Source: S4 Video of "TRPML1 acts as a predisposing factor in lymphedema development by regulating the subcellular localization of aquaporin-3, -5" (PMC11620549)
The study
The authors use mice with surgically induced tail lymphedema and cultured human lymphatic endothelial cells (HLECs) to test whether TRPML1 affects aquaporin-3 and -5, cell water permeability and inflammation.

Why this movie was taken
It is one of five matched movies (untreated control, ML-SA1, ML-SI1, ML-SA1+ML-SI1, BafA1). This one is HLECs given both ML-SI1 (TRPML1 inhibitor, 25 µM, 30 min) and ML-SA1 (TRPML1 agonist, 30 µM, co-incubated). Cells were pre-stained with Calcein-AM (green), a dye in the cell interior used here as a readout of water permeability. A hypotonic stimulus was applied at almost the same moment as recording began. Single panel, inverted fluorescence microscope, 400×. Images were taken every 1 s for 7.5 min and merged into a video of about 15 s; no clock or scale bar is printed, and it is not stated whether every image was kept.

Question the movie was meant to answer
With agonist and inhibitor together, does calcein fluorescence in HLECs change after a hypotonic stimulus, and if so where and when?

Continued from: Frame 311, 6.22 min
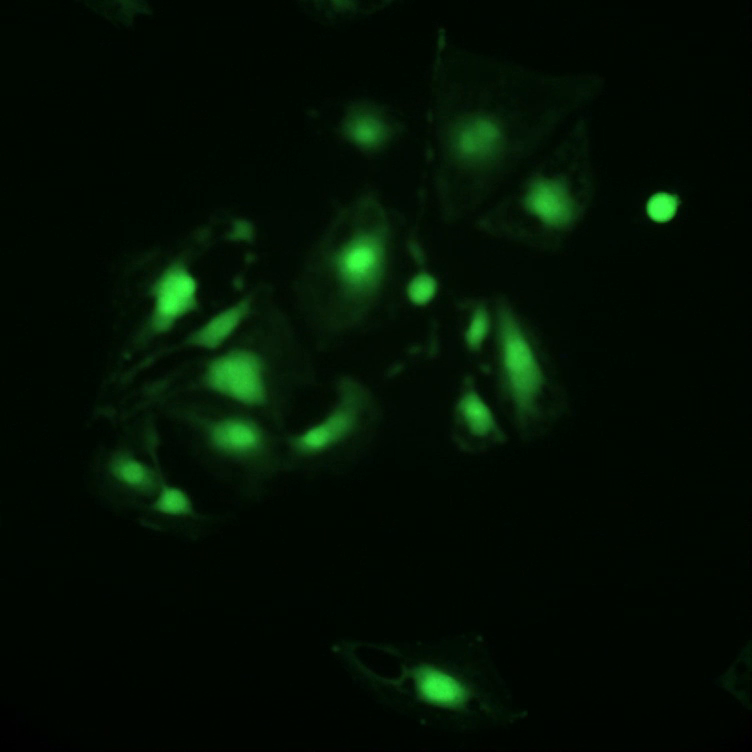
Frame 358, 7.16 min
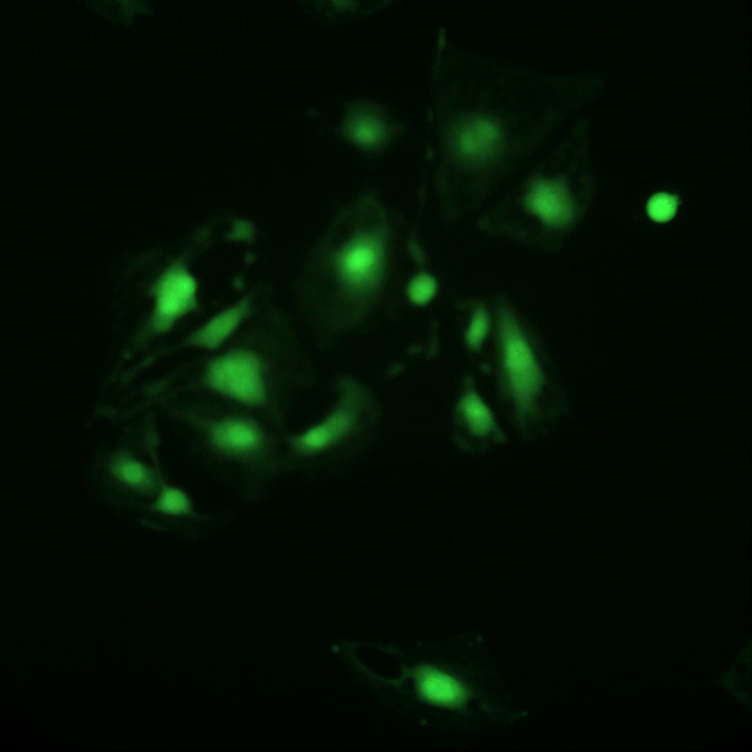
The HLECs are still losing calcein signal after seven minutes in hypotonic medium, now by somewhat under a tenth per minute, with no late swelling or lysis. The block-shaped and spindle-shaped cells in the cluster dim slightly and without a step, while footprints, beaded processes and dye-free holes stay fixed. The isolated rounded cell dims by about as much, so a compact, weakly attached cell still shares the loss, which again leans toward photobleaching, though calcein export remains possible. The margin spots of the lone cell with the oval hole hold their brightness.

Over the recording so far, then, the visible response is a fall shared across cells. It was steepest in the first minute and a half, when about half of the signal went, and has slowed since. The only local gains are the few late margin spots in that one cell. Any water entry under ML-SI1 plus ML-SA1 was modest, hidden, or partly over before imaging.

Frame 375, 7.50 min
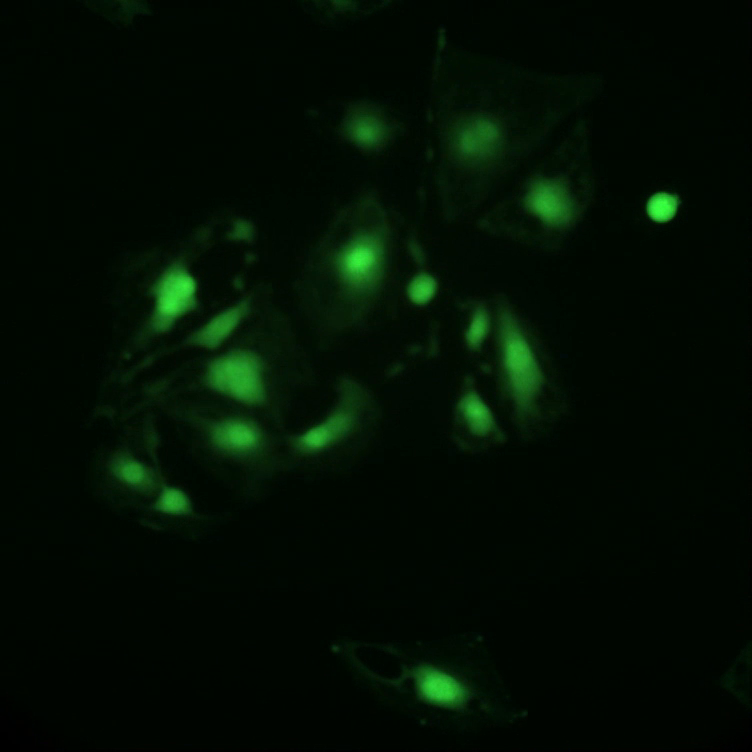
The HLECs do not visibly respond over these last twenty seconds. Spread cells keep their footprints, beads and dye-free holes stay as they were, and neither rounded cell widens. Nuclear regions and lamellae lose only a few percent of their calcein signal, about what the slowed decline predicts over so short a time.

The recording therefore ends with cells at roughly a fifth of their starting calcein signal after seven and a half minutes of hypotonic medium with both drugs. Much of the missing signal may be bleached dye that never left, so brightness does not say how much calcein remains. Apart from the bright body lost early at the border, whose fate is unknown, no cell shows a sudden emptying, so the treatment is not acutely lytic to the cells in view. Keeping calcein inside does not measure how readily water crosses the membrane, however: aquaporins pass water but not this dye.

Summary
Esterases in these HLECs cleave Calcein-AM, and intact membranes trap the product. Hypotonic medium draws water in through the bilayer and aquaporins; the study asks whether TRPML1 calcium release alters that route, here with agonist and inhibitor together. From 0.00 to 7.50 min the cells lose calcein signal without visible spreading, retraction or lysis. A bright border body vanishes near 0.56 min in the same image that nudges the isolated rounded cell, so it probably drifted away.

The fall is steepest at the start and slows: about 20–25% of the signal is gone by 0.5 min, nearly 40% by 1 min, half by about 1.5 min and almost 80% by 7.50 min. Lamellae, spread cells' nuclear regions and rounded cells follow nearly the same curve, and untreated cells in the matched movie lose a similar amount. Photobleaching therefore probably dominates; dye export, dilution and focus drift could contribute.

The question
Yes, calcein fluorescence changes: it declines in essentially all cells in view from the first seconds, with no general brightening. Saturation hides the early fall in the thick cores, and the background also darkens in steps during the first minute and a half.

The local response is more telling. In the agonist-only movie, many bright spots break out along cell margins and thin lamellae between about 0.5 and 0.9 min. With ML-SI1 added, no such outbreak occurs at that time. Only one cell later gains a few margin spots, from about 1.6 min. This fits ML-SI1 blocking the ML-SA1 effect, consistent with brain endothelial cells, where a related TRPML1 antagonist, ML-SI3, abolishes ML-SA1-induced calcium release (PMC11224436). It rests on one field per condition.

The movie does not show that the general fall reflects water permeability: there is no pre-stimulus baseline or isotonic control, and bleaching, export and cell height are not separated.

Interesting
1. The isolated rounded cell looks brightest to the end, yet it loses about the same fraction of signal as spread cells; it simply began far above saturation. Export across membrane should favour loss from thin cells, so this points to bleaching. Moderate confidence. Test: unsaturated imaging at different exposure rates, with an isotonic control and an anion-transport inhibitor such as probenecid.

2. The lone spread cell with the large oval hole develops a few margin spots that truly brighten while its lamella fades: one corner from about 1.6 min, the opposite margin from about 2.6 min, and the corner beside the hole from about 4.9 min. The staggered timing argues against a single focus shift. A few late margin spots also appear with ML-SI1 alone, but none by the same measure in untreated cells. They could be blebs, retraction tips or a weak form of the agonist response. The brightening is clear, its origin is not. Test: membrane dye with confocal imaging, in many fields.

3. Dye-excluding holes keep their area to within about 5% throughout. A gap between cell extensions would do this; a vacuole might too if little water crosses its membrane. High confidence in the stability, low in the identity. Test: membrane and lysosomal markers, extracellular dye and z-stacks during the hypotonic shock.

